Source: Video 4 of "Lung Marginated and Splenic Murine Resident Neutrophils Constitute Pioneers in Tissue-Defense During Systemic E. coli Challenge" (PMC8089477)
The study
The authors inject mice intravenously with fluorescent, inactivated E. coli (K-12) bioparticles and use intravital microscopy, tissue slices and flow cytometry to examine what neutrophils in blood, bone marrow, lung and spleen do during the first hour.

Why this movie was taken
It is the spleen intravital recording, from a live, anaesthetised C57Bl/6J female mouse (6-8 weeks) given E. coli particles. Neutrophils are labelled with injected anti-Ly6G-PE (red). Yellow is most likely the E. coli particles, as in the paper's lung movies; the caption gives no colour key. The spleen protocol also lists vessel (CD31) and marginal zone macrophage (CD169) labels, but no separate colour for them is evident in the first and last frames. Single panel, confocal, 25x water objective; the protocol takes 3 z-slices 5 µm apart. Scale bar 20 µm. The printed clock runs from 0:00:00 to 0:01:08 over 69 frames, one unit per frame; its units and the time since injection are not stated, so real time is uncertain.

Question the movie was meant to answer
How do neutrophils in the spleen behave, in movement and position, when E. coli particles are present?

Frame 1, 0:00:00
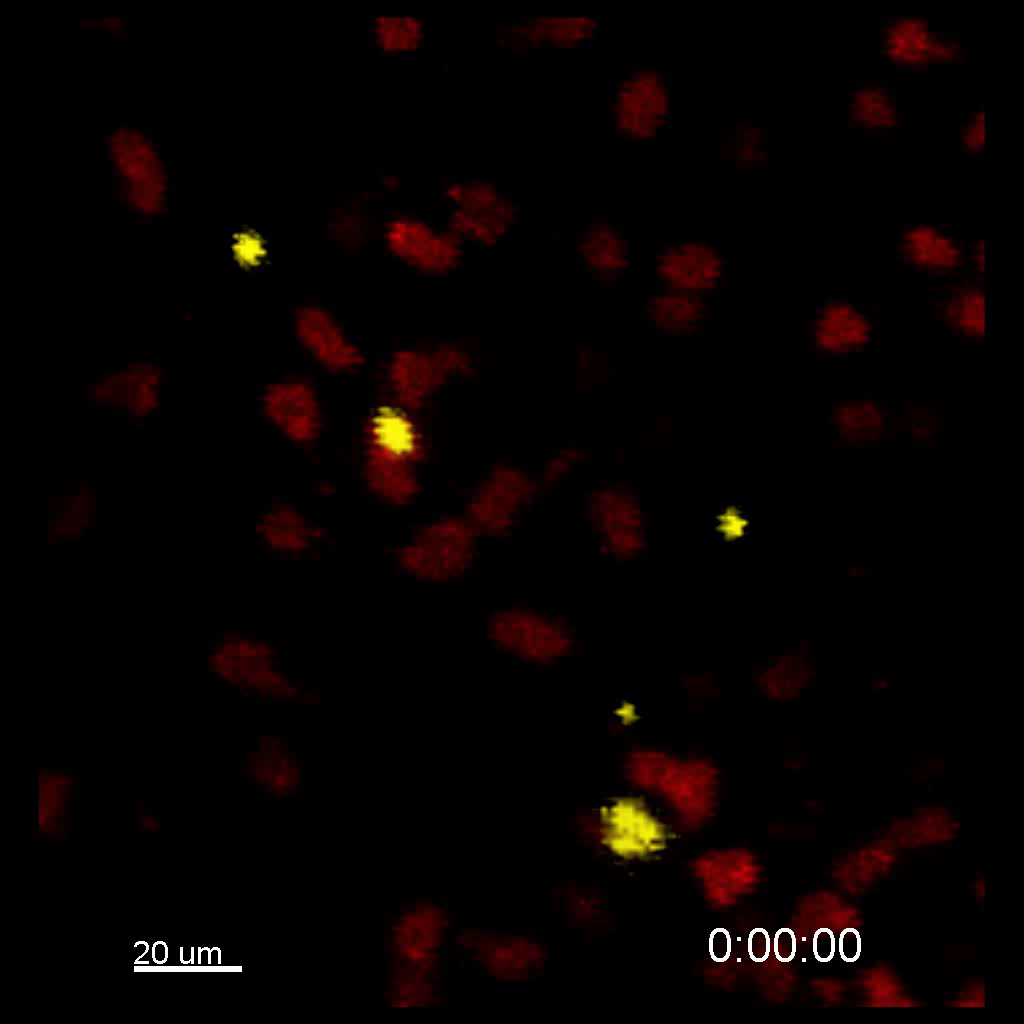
The spleen filters blood: in the red pulp, blood percolates through an open meshwork where macrophages and resident or passing neutrophils can seize microbes, while marginal-zone macrophages capture particles at the border of the white pulp. Neutrophils search by crawling, recognise bacteria mainly through bound complement or antibody, and engulf them. Because these E. coli are inactivated, they can be captured and can trigger sensing, but they cannot multiply or swim away. The experiment asks whether neutrophils patrol, converge on the particles or stop beside them.

At this moment the tissue already holds several dozen Ly6G-labelled neutrophils, scattered rather than gathered into one swarm. Many are ovoid, and some are elongated or tapered, a shape that fits crawling or squeezing through the meshwork, though a single frame cannot show movement. The presumed E. coli signal sits in five deposits. The larger ones, roughly 8–12 µm across, are far bigger than one bacterium, so they are probably clumps or particles packed inside a phagocyte, possibly an unlabelled macrophage. One overlaps a neutrophil and another lies against a neutrophil pair, whereas the smaller deposits have no obvious neutrophil attached. Contact is therefore plausible, but uptake is unproven, since cells at slightly different depths can overlap.

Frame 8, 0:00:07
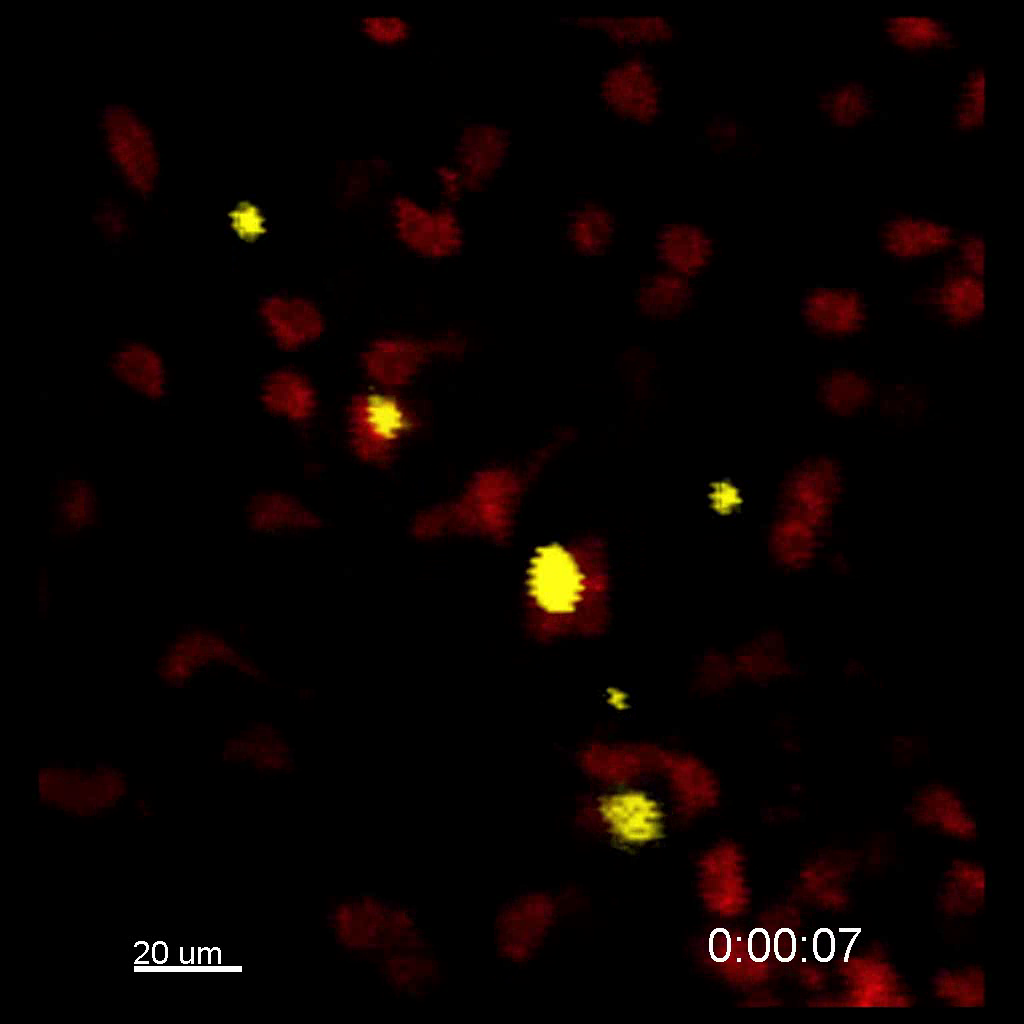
Neutrophils are engaging a newly arrived E. coli deposit. At clock 0:00:01 it appears at full size, about 12 µm across, against a neutrophil that was alone a moment before. That abruptness fits a clump or particle-laden cell delivered by blood, though entry from another depth is possible. It then slides about 9 µm, most of its own diameter, until it rests above the first neutrophil at 0:00:04, and afterwards nearly stops, as if caught. A second, elongated neutrophil comes down from above and touches the deposit's flank from 0:00:04, so by 0:00:07 Ly6G signal borders it below and on one flank. This looks like contact by two cells, perhaps attempted engulfment, but the deposit is as big as a neutrophil and uptake is not shown. A third, stretched neutrophil lies above on the other side, still apart.

The neutrophil pair at the other large deposit now arches over it, strengthening the case for real contact. By contrast, two neutrophils move past a small deposit, one briefly touching it, and continue on. Contact alone therefore does not stop every cell; deposit size, opsonin coating or depth may matter.

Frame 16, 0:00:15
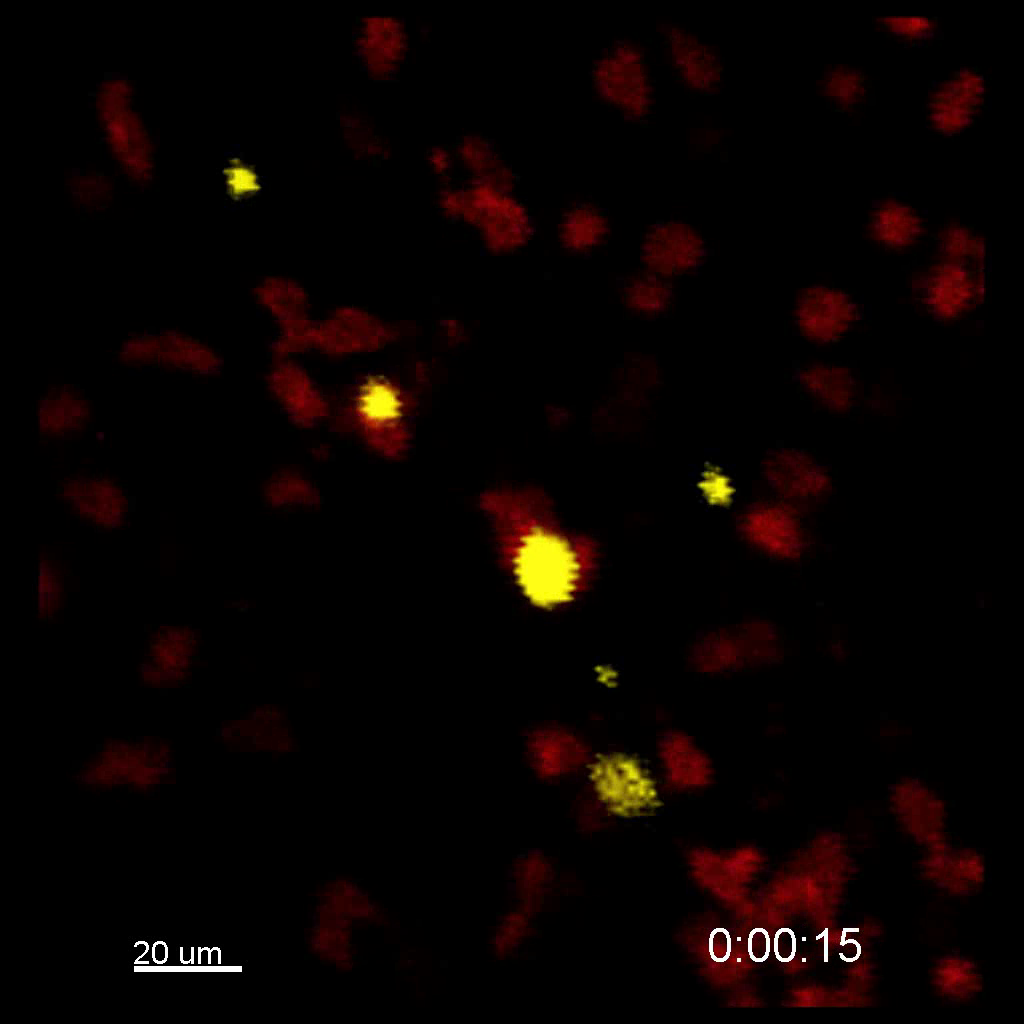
Neutrophil engagement is now diverging between the two large E. coli deposits. At the newly arrived one, a third neutrophil, stretched out above and to the side at first, reaches the deposit by about clock 0:00:10 and stays pressed against its upper side. Ly6G signal recedes from below, where the first neutrophil lay, and persists along the opposite flank, where the second arrived. Cells meeting at one nearly stationary target fit local chemotaxis followed by adhesion, probably to opsonised particles. They may be trying to share a mass too large for one cell, but none is seen engulfing it. The deposit's visible area rises by about a third, partly in a step at 0:00:10, so more of it has probably moved into the imaged depth.

At the lower large deposit, the neutrophil arch separates into two rounder cells on either side, so the earlier case for firm contact weakens. This deposit and the small one above it nearly vanish together at 0:00:10 and then return, which indicates a depth shift rather than digestion.

Elsewhere, neutrophils keep crawling. Several crowd together near the lower right edge without visible particles, so clustering need not be driven by E. coli in this plane.

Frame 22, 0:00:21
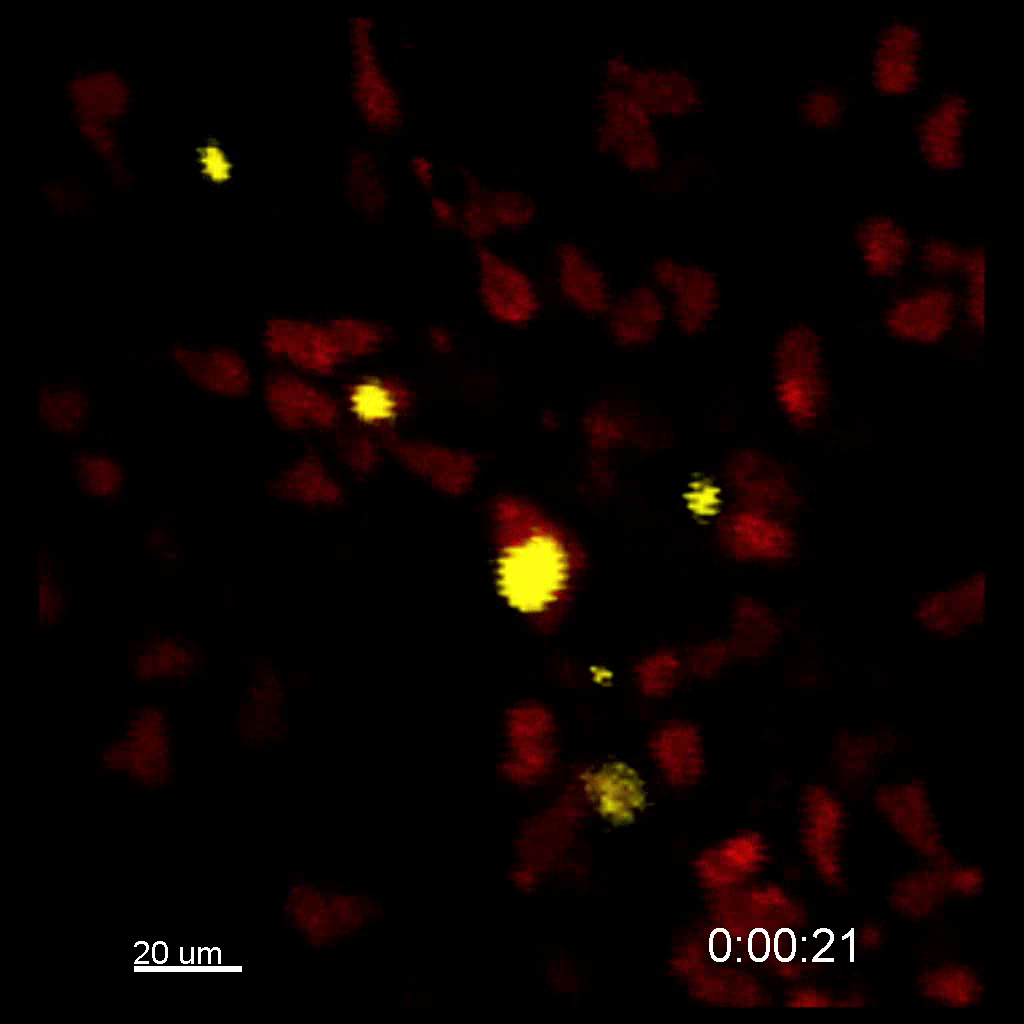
Neutrophil contact at the largest E. coli deposit is becoming more extensive. The two separate Ly6G patches join by about clock 0:00:18 into a continuous cap over the upper side and far flank, with faint signal also appearing below. The cells may be spreading along the particles through complement or Fc receptors, but one spread cell and two touching cells now look alike. The deposit grows slightly, by about a tenth in area, rather than shrinking, and much of its margin stays free of Ly6G signal, so engulfment is still unproven.

Elsewhere, contact remains selective. The neutrophil below the deposit up and to the left of it detaches, elongates and crawls toward the largest deposit, while others stay crowded nearby. From a cluster above, a teardrop-shaped neutrophil travels roughly 13 µm downward, its tapered end trailing back to a small Ly6G-bright spot that was already there, and a few neighbours shift the same way. That could reflect a shared attractant or guidance by the meshwork. The pair beside the right-hand deposit keeps its distance, and the flanking cells at the lower large one do not close in.

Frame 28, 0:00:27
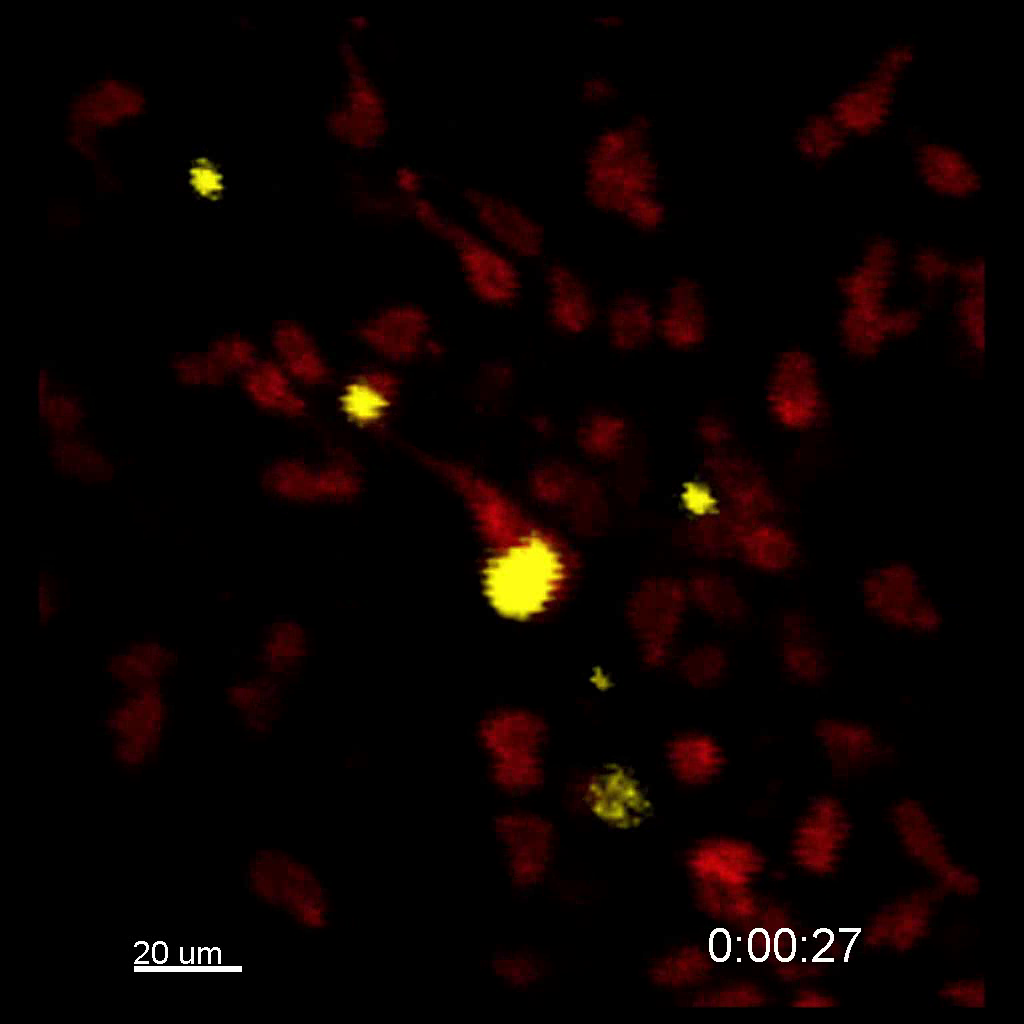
At least a fourth neutrophil now joins the cells at the largest E. coli deposit. The neutrophil that was crawling from the smaller deposit reaches the Ly6G cap by about clock 0:00:24 and its signal merges with it. By 0:00:27 the merged signal is a cone with a thin tail stretching back toward the smaller deposit. This suggests a front gripping the particles while a rear still adheres near its starting point, though cell borders within the cone cannot be resolved. Directed arrival strengthens the case for a local attractant, perhaps complement fragments or LTB4 from the first cells, but a shared tissue track could also guide it. The faint signal below the deposit fades, so the cells are not enclosing it in this plane.

More neutrophils are gathering between this deposit and the small one to its right. Dim Ly6G-labelled bodies brighten above the gap, probably rising into the imaged depth, and a cell leaves the side of the smallest deposit and crawls up into it. They have not touched the large deposit, so recruitment is only starting. The teardrop-shaped neutrophil has stalled with its long tail intact, weakening the idea of a field-wide attractant. Neutrophils flanking the lower large deposit move slightly apart.

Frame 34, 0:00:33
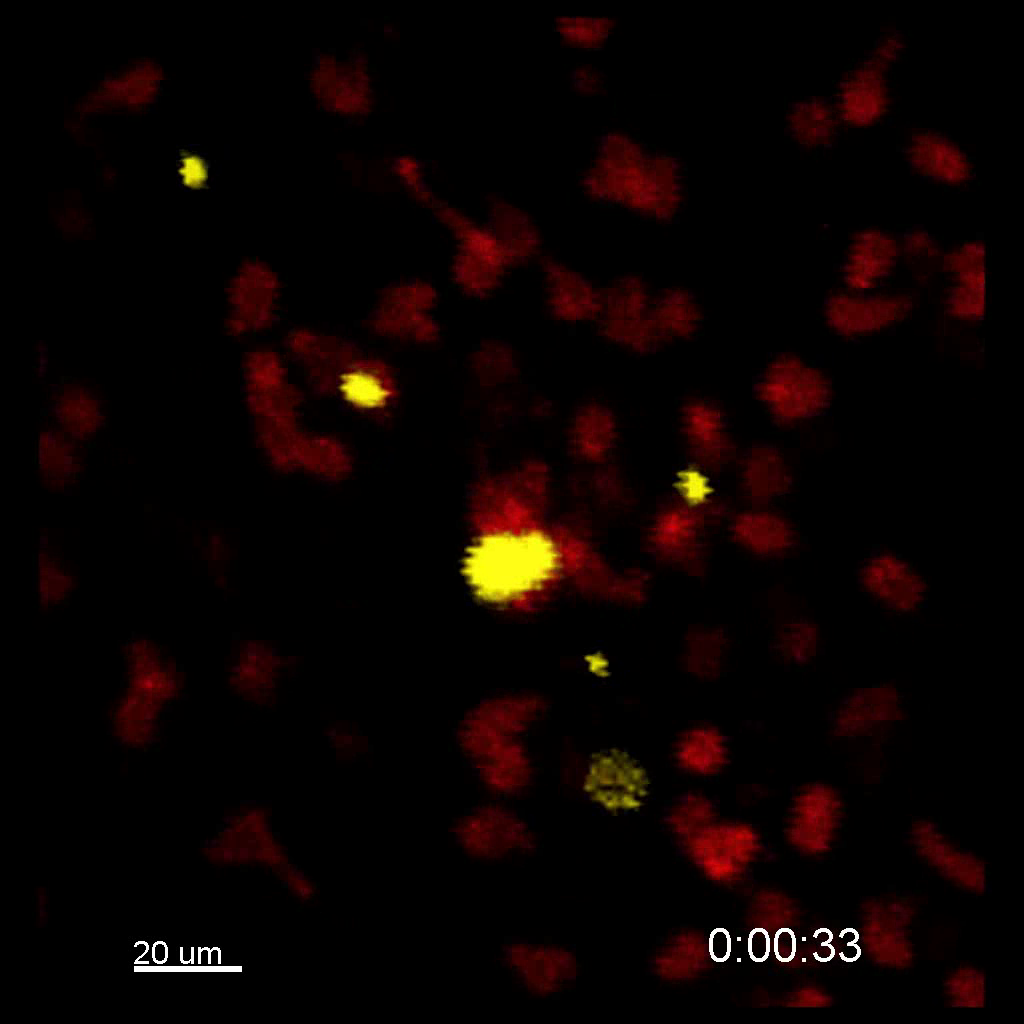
Another neutrophil, at least the fifth, is recruited to the largest E. coli deposit while the previous arrival pulls in its rear. From clock 0:00:28 to 0:00:31 the long tail shortens into a broad Ly6G mass against the deposit, as expected when actomyosin contraction releases the trailing adhesions. The cell has therefore probably committed to the site.

The new arrival starts as a rounded neutrophil about 12 µm away, the one that crawled up past the smallest deposit. It becomes irregular at 0:00:30, stretches toward the deposit, and touches its flank by 0:00:32 to 0:00:33 with its rear still trailing. Two cells approaching from different sides favour a local attractant over one shared tissue track. Ly6G signal also returns below, and the deposit looks wider and flatter while its area rises by about a seventh. The cells may be deforming or turning it, or more of it has entered the optical section; engulfment remains unproven.

Neutrophils rearrange around the two smaller deposits nearby, and one leaves the left-hand cluster. Those beside the lower large deposit still do not close in, so recruitment stays selective.

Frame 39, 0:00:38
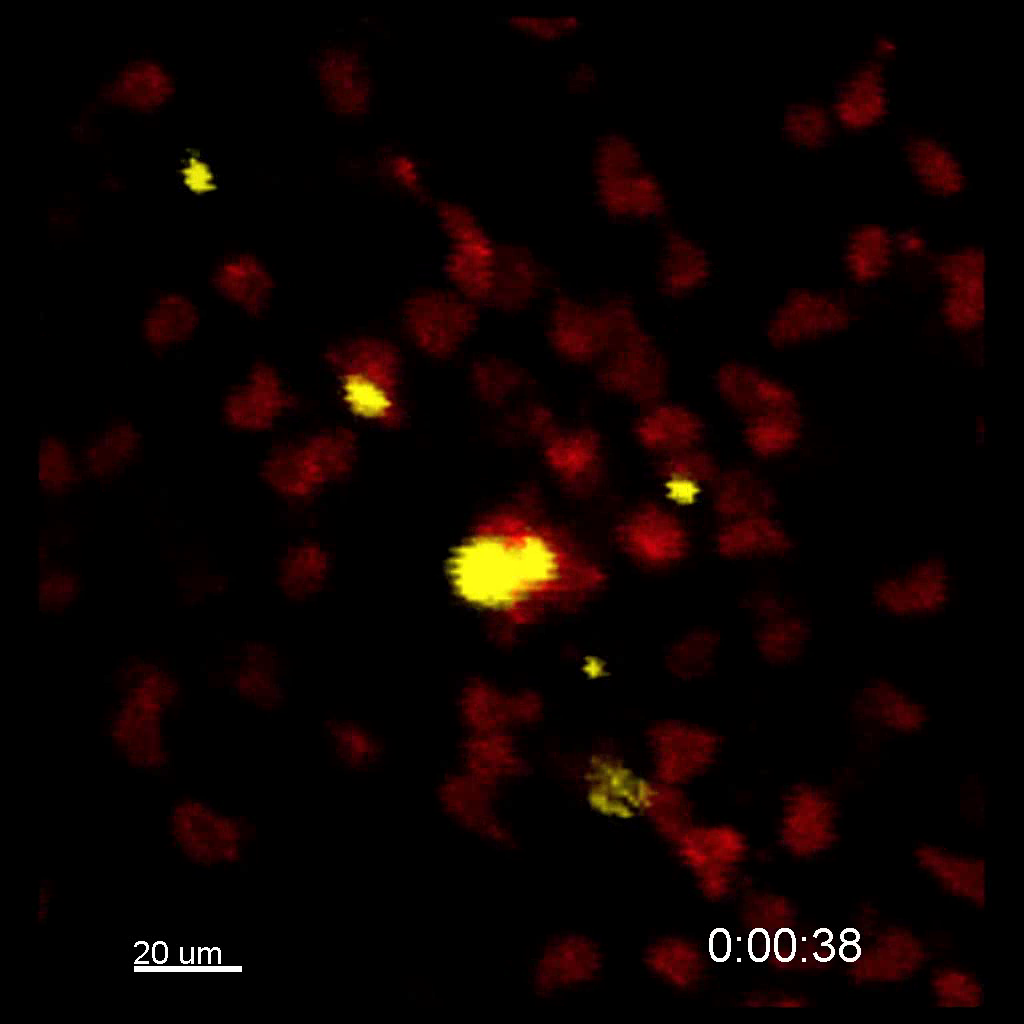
The latest recruit consolidates at the largest E. coli deposit. Its trailing rear shortens between clock 0:00:33 and 0:00:35, and it becomes a compact wedge against the flank, the same reach-then-retract sequence as the cell before it. The Ly6G mass above flattens onto the particles, and by 0:00:38 it overlaps a notch between two deposit lobes. The cells may be pressing between loosely joined particles. However, the deposit has lengthened to about 20 µm and covers roughly 190 µm², twice its area at 0:00:07. The second lobe may therefore be material newly turned, carried or raised into view rather than a piece pried from the first. Much of the margin remains uncovered, so engulfment is still unproven.

Another neutrophil above and to the right crawls about 6 µm toward the site, a possible further recruit. Engagement also widens: a cell from the crowd beside the lower large deposit stretches out to touch it by about 0:00:37, while another edges nearer. Those neighbours were therefore not permanently indifferent. Farther away, a neutrophil leaves a pair near the top and moves downward, whereas the teardrop-shaped cell remains tethered by its tail, so responses still differ from cell to cell.

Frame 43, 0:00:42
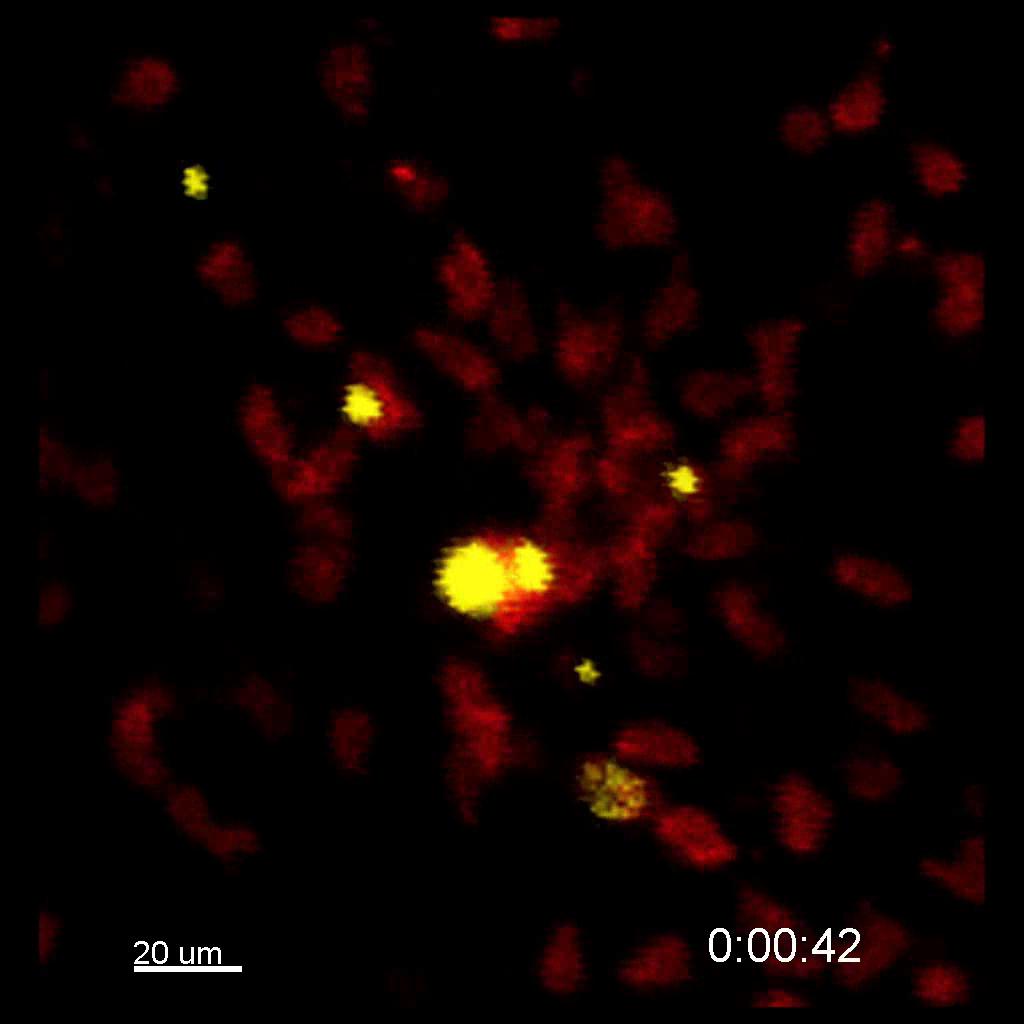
Neutrophils are gathering quickly beside the largest E. coli deposit. Ly6G-labelled area within 30 µm of it rises by about 40% between clock 0:00:39 and 0:00:42, almost all above and to the right. One neutrophil travels roughly 12 µm downward from the group above and to the right, while the round cell near the right-hand small deposit elongates, and together with dimmer neighbours they form a loose stream beside the site. This fits relayed chemotaxis, perhaps through LTB4, but a shared tissue path remains possible.

The notch in the deposit deepens over the same time, with Ly6G signal over it thinning above and thickening below, as if a cell is pushing in. The lobes are not yet separated: bright E. coli signal still bridges them, so the narrow Ly6G line may lie over the neck rather than through it. The smaller lobe, roughly 7 by 9 µm, is bordered by Ly6G on several sides and the larger one stays mostly uncovered; uptake is not shown. The deposit's area stops growing at just over 200 µm².

The teardrop-shaped cell loses its tail at 0:00:39 and rounds into an oval, so its tether was temporary.

